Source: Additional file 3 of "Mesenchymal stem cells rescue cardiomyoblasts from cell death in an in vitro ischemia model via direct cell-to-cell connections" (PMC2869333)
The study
The authors deprive cultured H9c2 rat cardiomyoblasts of oxygen and glucose for 150 min as an in vitro model of ischemia, add healthy mouse bone marrow mesenchymal stem cells (MSCs) 30 min afterwards, and examine cell viability and contacts between the two cell types by confocal microscopy and flow cytometry.

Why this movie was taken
It is part of the time-lapse work on how the two cell types interact in shared culture. H9c2 cells were labelled beforehand with the membrane dye Vybrant DiO (green) and MSCs with Vybrant DiD (red); a cell carrying both dyes would look yellow. The colours are overlaid on a grey transmitted-light image showing cell outlines. Single panel; the printed clock runs from 0 to 372 min over 32 frames, so about 12 min per frame if evenly spaced. Scale bar 20 µm. The caption does not say whether these H9c2 cells had been through the deprivation, or what time point 0 min marks.

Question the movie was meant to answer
How do the cardiomyoblasts and stem cells behave towards each other over several hours in the same dish?

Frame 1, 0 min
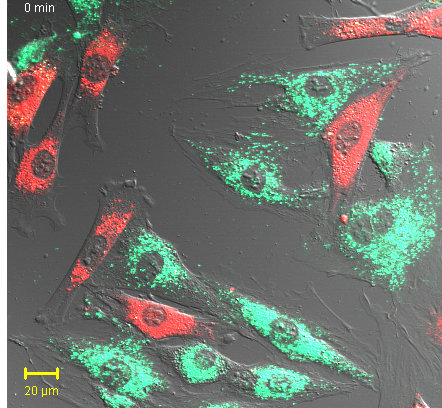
The culture pairs two adherent, motile cell types: H9c2 cardiomyoblasts, which are proliferating muscle precursors rather than beating heart cells, and mesenchymal stem cells (MSCs), which crawl like fibroblasts by pushing out actin-rich lamellae and retracting their tails. In other co-cultures, MSCs support damaged cells through secreted factors, gap junctions, thin membrane tubes that can carry organelles, or occasional fusion. The movie can test the contact-dependent routes: fusion should mix DiO and DiD throughout one cell, whereas exchange of vesicles or organelles should add only scattered spots of the partner's dye.

Both populations are now well spread and mostly keep their own label, so no cell looks like an obvious hybrid. The exception is an MSC at the edge of view, pressed against a DiO-labelled cell: mixed-label spots are scattered through it, so some dye exchange, uptake of labelled debris or overlap preceded this frame. The MSCs have had time to attach, so 0 min is probably not the moment they were added. Both dyes lie largely in puncta around unlabelled nuclei, as expected once stained plasma membrane has been internalised into endosomes. Contact is already established: one MSC lies wedged among several H9c2 cells, and another flanks an H9c2 cell, its broad, ruffled end and narrow opposite end suggesting polarised migration. A few DiD spots sit on or beside H9c2 cells; these could be early transfer, shed debris or overlap. Most H9c2 cells are flat, but one small cell beside the binucleate H9c2 cell already has a beaded, bleb-like margin; neither shows whether they were deprived.

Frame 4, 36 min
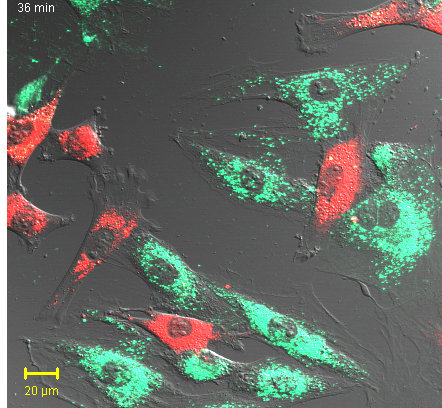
The MSCs do most of the moving, while the H9c2 cells change shape but largely hold their positions. Contact between the two is therefore being remade continually. The wedged MSC withdrew the long tail it had laid along the upper H9c2 cell within 12 min, shortened into a rod, then respread and pushed a ruffled front past the binucleate H9c2 cell. Such quick recoil fits adhesion release followed by actomyosin contraction, with new actin-driven protrusion afterwards. Two MSCs in the neighbouring group also lost long extensions and shortened after 12 min; one now meets the advancing lamella of the MSC that looked polarised earlier, which supports that reading.

The lower MSC first extended a thin process toward the elongated H9c2 cell, then shifted about 15 µm and now abuts a smaller one. DiD spots over that cell could be transferred vesicles or simply overlapping MSC edge. No cell shows the whole-cell dye mixing expected of fusion.

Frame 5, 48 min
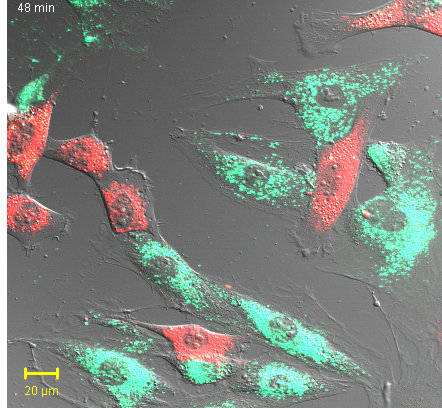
The polarised MSC completes a migration step: its rear releases, and within 12 min the tail of roughly 50 µm is gone and the nucleus has moved about 25 µm forward. Loss of rear adhesions and actomyosin contraction would explain this, and it supports the earlier reading of front and rear. Its DiD vesicles, previously split ahead of and behind the nucleus, now surround it. The broad ruffled front has become a compact, smoother margin where it meets the next MSC, possibly contact inhibition of protrusion. The cell now bridges that MSC and the end of an H9c2 cell, with the labels still sharply separated, so this is contact without visible fusion.

The wedged MSC extends along the upper H9c2 cell as a gap opens beside the binucleate one. A DiD spot stays with the binucleate cell and now lies nearer its nuclei, which favours transferred or adherent material over overlapping MSC edge; uptake remains unproven.

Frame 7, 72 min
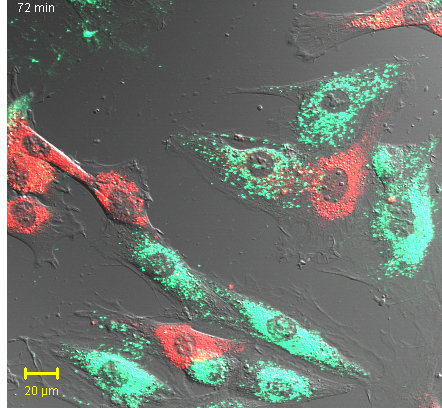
The wedged MSC and the elongated H9c2 cell beside it now show the first strong sign of material exchange. A few DiD spots lie at their junction at 60 min; 12 min later many are interspersed with DiO vesicles, reaching about 30 µm to the H9c2 nucleus. That spread is fast enough for motor-driven vesicle transport through a newly opened cytoplasmic connection, so early fusion is now plausible. Transfer through a narrower bridge, or a thin MSC lamella overlapping the H9c2 cell, could look similar. Both nuclei remain separate and the labels are only locally mixed; sustained mixing in both directions would favour fusion. The yellow strip where the lower MSC meets the small H9c2 cell stays confined to their border, so overlap suffices there.

In the MSC group, the middle cell becomes a taut spindle as its nucleus moves back about 25–30 µm, while its tip stays joined to the previously polarised MSC, which keeps a thin, ruffling lamella on its free side.

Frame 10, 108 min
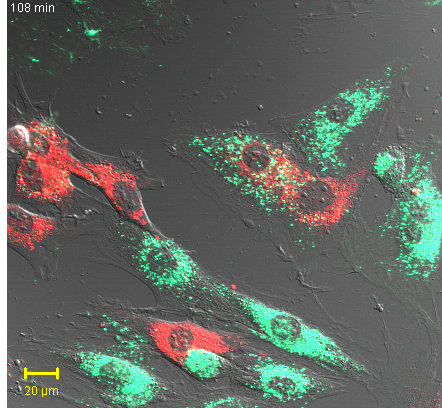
The wedged MSC and the elongated H9c2 cell now exchange material in both directions, though unequally, which makes cell fusion the best explanation. DiD vesicles are already scattered round the H9c2 nucleus by 84 min, encircle it by 96 min, and make up more than half of the label there by 108 min. Far fewer DiO and mixed-dye spots appear on the MSC side, mainly along its lower margin. A thin overlapping lamella would not readily give this pattern. Broad cytoplasmic continuity would, with microtubule motors probably carrying vesicles toward the H9c2 nucleus. The nuclei remain separate, about 43 µm apart, so this would be a binucleate hybrid whose far ends still keep mostly their original dyes. A wide bridge without full merger remains possible.

Contact alone is not enough: the previously polarised MSC and the lower MSC still touch H9c2 cells with little or no mixing. The upper H9c2 cell retracts its long tail by 84 min and narrows. In the MSC group the taut spindle respreads, so its tension was temporary, and a rounded cell of unclear fate appears beside it.

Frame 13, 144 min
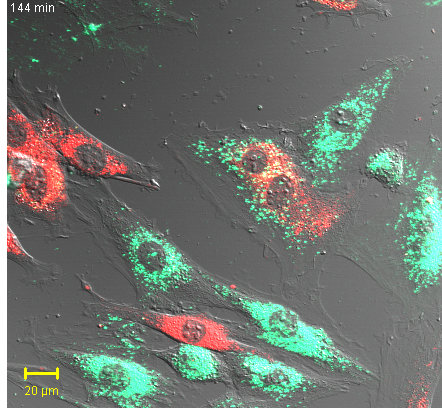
The fused-looking pair now behaves as one binucleate cell: between 120 and 132 min the MSC-derived nucleus moves about 17 µm toward the almost stationary H9c2 nucleus, cutting their separation from roughly 41 to 26 µm, where it stays. Many DiD vesicles remain behind at the MSC end, so the nucleus travels through the cytoplasm rather than the whole MSC crawling. Mixed-dye vesicles now surround both nuclei, further favouring fusion over a narrow bridge. In cultured myotubes, dynein pulls a newly fused nucleus along microtubules toward the nuclei already there (PMC9917663); a similar mechanism is likely here. The nuclei have come together but not merged.

Elsewhere, contacts prove reversible. The previously polarised MSC draws its DiD-filled end off the H9c2 cell by 120 min, and its nucleus moves back about 30 µm in all, leaving no clear DiD behind. The lower MSC lengthens into a spindle while the small H9c2 cell respreads; their yellow border strip disappears, supporting overlap rather than exchange there.

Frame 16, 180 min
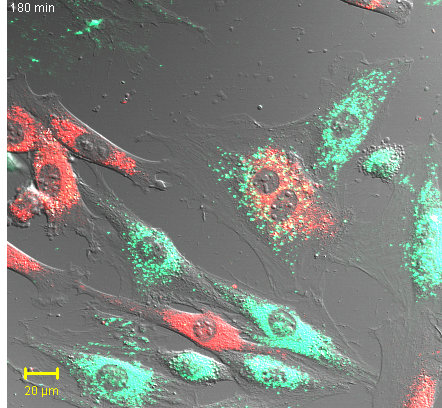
The fused-looking pair consolidates into a more compact binucleate cell. Its nuclei close from about 26 to 17 µm and now lie almost side by side. This time the H9c2-derived nucleus travels further, about 15 µm against 8 µm, as the H9c2 end's DiO vesicles draw inward. Microtubule motors, helped by contraction of the shared cytoplasm, probably pull the nuclei together. They remain two distinct nuclei, and DiD and mixed-dye vesicles surround both, while DiO still dominates the old H9c2 edge: cytoplasm is shared but vesicles are incompletely mixed. Nearly two hours without separation makes a transient bridge less likely.

The upper H9c2 cell beside the hybrid stays DiO-only, again showing that contact need not lead to exchange. The small H9c2 cell nearby, whose margin was beaded from the start and which had rounded up and become fringed with blebs by 132–144 min, now carries larger blebs all round. Stress, sustained contractility or early apoptosis could explain this; no fragmentation proves death. In the MSC group, the rounded cell emerges carrying DiD, while its neighbour, the MSC with mixed-label spots, pushes out ruffled protrusions.

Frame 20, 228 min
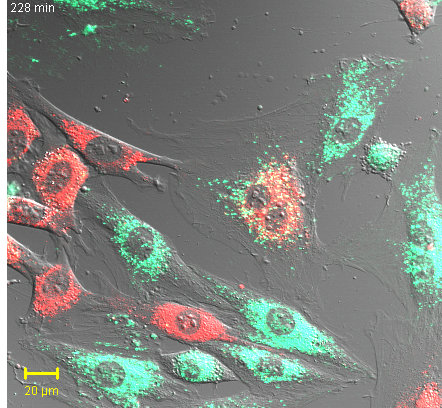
The hybrid still behaves as one cell. Its two nuclei shift about 10 µm together while staying about 17 µm apart, so they are held as a unit without merging. The DiD vesicles trailing at the old MSC end are drawn in toward them, mostly by 216 min, probably by microtubule transport and retraction of that end. Mixed-dye vesicles dominate around the nuclei, but a DiO-rich fringe persists on the far side, so mixing remains incomplete. Nearly two and a half hours since the first exchange further favours fusion.

The upper H9c2 cell draws back from the hybrid and ruffles at its opposite end, still DiO-only. The blebbed H9c2 cell neither respreads nor fragments, which leaves its fate open.

One of the original group of MSCs, which had slid to the edge of view after 132 min, crawls back in and meets the lower MSC's tail; that tail retracts and the lower MSC shortens. MSCs therefore change partners rather than simply leaving. A further MSC appears behind it, already carrying mixed-label spots. In the MSC group, the rounded DiD cell is replaced by 216 min by a flattened MSC, possibly the same cell respreading, though it lies at the edge of view.

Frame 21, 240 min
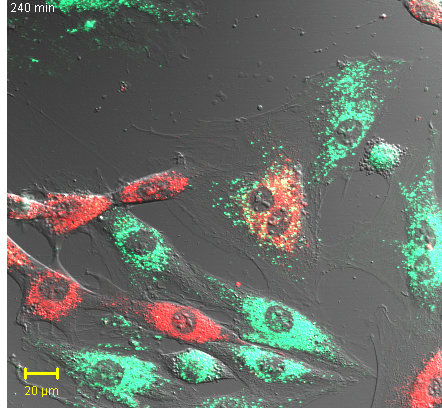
The MSC group suddenly loses its anchorage on the free side and recoils toward its H9c2 neighbour. Within 12 min, the upper MSC loses its long, taut extension and forked front and shortens into a spindle. Its nucleus travels about 40 µm, while the middle MSC, the one that has carried mixed-label spots from the start, is drawn the same way by roughly 20 µm and flattens into line with it. Faint strands remain across the vacated ground, as expected of retraction fibres, so adhesion failure followed by actomyosin recoil is more likely than crawling. The MSC that lay behind them on the free side is gone from view, so losing its hold or its junction with them may have been the trigger. The flattened MSC at the edge of view stays attached to the middle MSC and is stretched into line behind it. The upper and middle MSCs stay joined by a narrow neck, so tension was probably shared along the chain.

The recoil presses both MSCs against the H9c2 cell's tip, yet hardly any mixed label appears there, so even forced contact does not bring quick exchange. The hybrid's nuclei remain about 17 µm apart and unmerged. The MSC with mixed spots near the lower MSC moves further into view.

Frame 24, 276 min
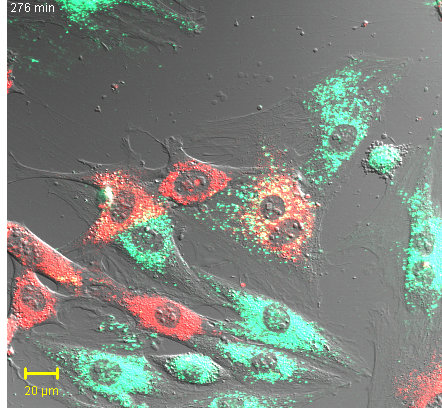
The recoiled MSCs recover and migrate into the H9c2 side, so the retreat was a release of tension rather than damage. The middle MSC respreads, and its nucleus advances about 25–30 µm while the H9c2 nucleus ahead barely moves. By 276 min these cells share a broad border, and mixed-label spots build up there, mainly on the MSC side. This MSC already held mixed spots at 0 min, so not all are new, but their share of its label rises from about 1% at 252 min to 8% at 276 min, well above the 2–3% it carried earlier. Local DiO uptake, an early cytoplasmic opening or simple overlap at the border could explain the rise. Little DiD has entered the H9c2 cell, so fusion is not shown. A refractile DiO-bearing body riding at the MSC's rear is another possible DiO source.

The flattened MSC stretched out behind the middle one lets go after 264 min, leaving only a thin fibre, which may free the middle MSC to advance. The upper MSC extends new processes and moves about 20 µm toward the hybrid, reaching its DiO fringe. A further MSC slides in along the lower MSC's tail, already carrying mixed spots, probably acquired out of view. The hybrid shifts slightly, its nuclei still about 17 µm apart and unmerged.

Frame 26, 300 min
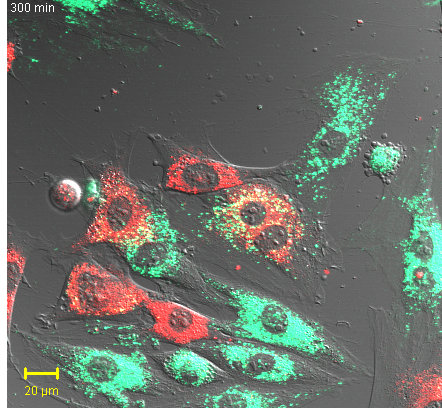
The second MSC–H9c2 contact is not following the hybrid's course. Its nuclei move apart, from roughly 24 to 32 µm, as the H9c2 nucleus shifts away, while mixed-label spots rise only a little further, to about 10% of the MSC's label, and stay near the border, mostly on the MSC side. The hybrid's H9c2 nucleus, by contrast, was surrounded mainly by DiD within an hour. Limited vesicle uptake or overlap, added to the spots this MSC already carried, therefore seems more likely than full fusion, though a narrow opening remains possible. The refractile DiO body ends up outside the MSC's rear margin, making it look more like adherent material than ingested cargo.

The hybrid's paired nuclei shift about 10 µm together without merging, and mixed vesicles spread into the former DiO fringe, so its contents are still blending. The upper MSC presses against its edge yet stays DiD-only.

The MSC with mixed spots advances roughly 50 µm, probably pulled by its adhesions to the lower MSC. Its taut tail releases after 288 min, and it broadens into a blunt-ended cell. Its former neighbour withdraws to the very edge of view. A round, DiD-bearing cell arrives where the stretched MSC had been lost, possibly that cell rounded up. It moves about 35 µm in 12 min, suggesting weak attachment; division or death cannot be judged.

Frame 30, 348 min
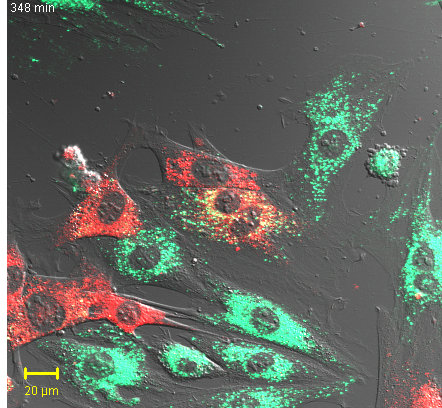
The second MSC–H9c2 pair now disengages, which argues against fusion. Its broad border shrinks to a narrow contact, the nuclei part from about 32 to 37 µm, and the mixed-label spots at the border largely go, leaving the MSC with about 3% mixed label, close to what it carried long before this contact. The H9c2 cell is left essentially DiO-only. Overlap therefore explains most of the mixing at this border, with at most slight vesicle uptake by the MSC.

The hybrid instead stays whole while moving about 18 µm, its two nuclei still about 17 µm apart and unmerged. The upper MSC flattens against it, yet a sharp cell boundary keeps DiD and mixed vesicles apart, so a second fusion is not evident.

The round DiD cell becomes two-lobed by 312 min, both lobes bearing DiD, then an irregular, refractile mass beside the DiO body. The two lobes would fit a cell dividing and the later ruffled, refractile outline would fit blebbing, attempted respreading or death, so its fate is open.

The MSC with mixed spots spreads toward the edge-of-view MSC, its nucleus shifting about 30 µm. The lower MSC then follows by a similar distance, mainly after 324 min, trailing taut retraction fibres, probably pulled through their shared junction.

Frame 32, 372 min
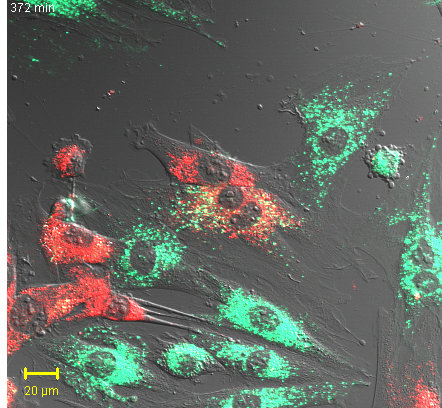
The middle MSC migrates away from its former partners, completing the break-up of the second MSC–H9c2 pairing. It loses its thin link to the upper MSC by 360 min, and its nucleus travels about 27 µm toward the lower MSC group, which has pushed a DiD-filled protrusion to meet it. Its H9c2 neighbour barely moves and stays almost DiO-only, and the MSC's mixed label is back at about 2%, no more than at the start, again favouring overlap over fusion.

The refractile DiD mass becomes a round cell by 360 min, then shows a nucleus and ruffled margin at 372 min. It is therefore probably a living cell reattaching; after the two-lobed stage it could be one daughter of a division, but only one clear new nucleus is seen. A taut strand joins it to the DiO-capped end of the middle MSC, probably a membrane tether drawn out as they separated.

The hybrid still holds two unmerged nuclei about 15–17 µm apart among mixed vesicles, about five hours after exchange began. The upper MSC pressed against it stays DiD-only. In this field, then, contact is frequent and mostly reversible, while fusion-like merger is seen once; dye mixing alone cannot show whether it rescues the H9c2 cell.

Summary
The MSCs repeatedly protrude, pull on their contacts, release and recoil, while most H9c2 cells hold their ground and change shape. Contacts therefore form and break throughout. From 60 to 72 min one MSC passes DiD vesicles into a neighbouring H9c2 cell. DiD encircles the H9c2 nucleus by 96 min and by 108 min both dyes have crossed, DiD far more than DiO, best explained by cell fusion. The nuclei, about 43 µm apart at 108 min, close to about 26 µm by 132 min and 17 µm by 180 min, probably drawn by microtubule motors. They stay paired and unmerged to 372 min while mixed vesicles spread through the shared cytoplasm, though unevenly. Other encounters differ. One MSC group loses anchorage at 240 min and recoils against an H9c2 cell. The MSC that then presses on that cell already carried mixed-label spots at 0 min; they rise from 2–3% of its label to about 10% at 300 min at the shared border, then fall back to about 2% as the cells part, and the H9c2 cell remains almost DiO-only. MSCs also leave and rejoin one another, probably pulling through shared junctions.

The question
The movie answers partly. It shows clearly that MSCs repeatedly meet H9c2 cells, and that most contacts are reversible and leave little lasting dye exchange (0–72, 108–144 and 276–372 min). Whether MSCs seek H9c2 cells out cannot be told from it. It shows one fusion-like merger: transfer at 60–72 min, mixing in both directions by 108 min, nuclear approach at 120–180 min and persistence to 372 min. A wide stable bridge is not strictly excluded, because no cytosolic or plasma-membrane marker was imaged. Mixed spots alone are weak evidence, since two MSCs carried some before their contacts seen here. The movie cannot give the frequency of fusion, show whether it rescues H9c2 cells, or reveal secreted signals or what thin strands carry. Nor can it link behaviour to deprivation, which is unstated here.

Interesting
1. The hybrid's nuclei approach in two steps, the MSC nucleus moving first and the H9c2 nucleus further later, then travel as a pair. In cultured myotubes, dynein draws a newly fused nucleus toward those already there (PMC9917663), and a shared microtubule array may act here. The movement is certain, the mechanism a guess. Labelled tubulin and centrosomes, with nocodazole or dynein inhibition, would test it.

2. A compact DiD-bearing spot lies at the edge of the binucleate H9c2 cell at 0 min, beside the wedged MSC, and appears to stay with it to 372 min, moving in near its nuclei by 48 min, despite no merger. It could be an engulfed MSC fragment or vesicle. I am moderately confident that it is the same spot, less so that it is internal. Z-stacks, surface-dye quenching and lysosomal or mitochondrial markers would decide.

3. The small H9c2 cell has a beaded margin from the start, rounds up, is ringed with blebs by about 132–144 min and stays so to 372 min without fragmenting or respreading. This could be stalled apoptosis, death already complete, or sustained contractility in a poorly attached cell. The persistence is clear; its fate is not. Annexin V, a caspase reporter, a dye-exclusion test and ROCK inhibition would separate these.

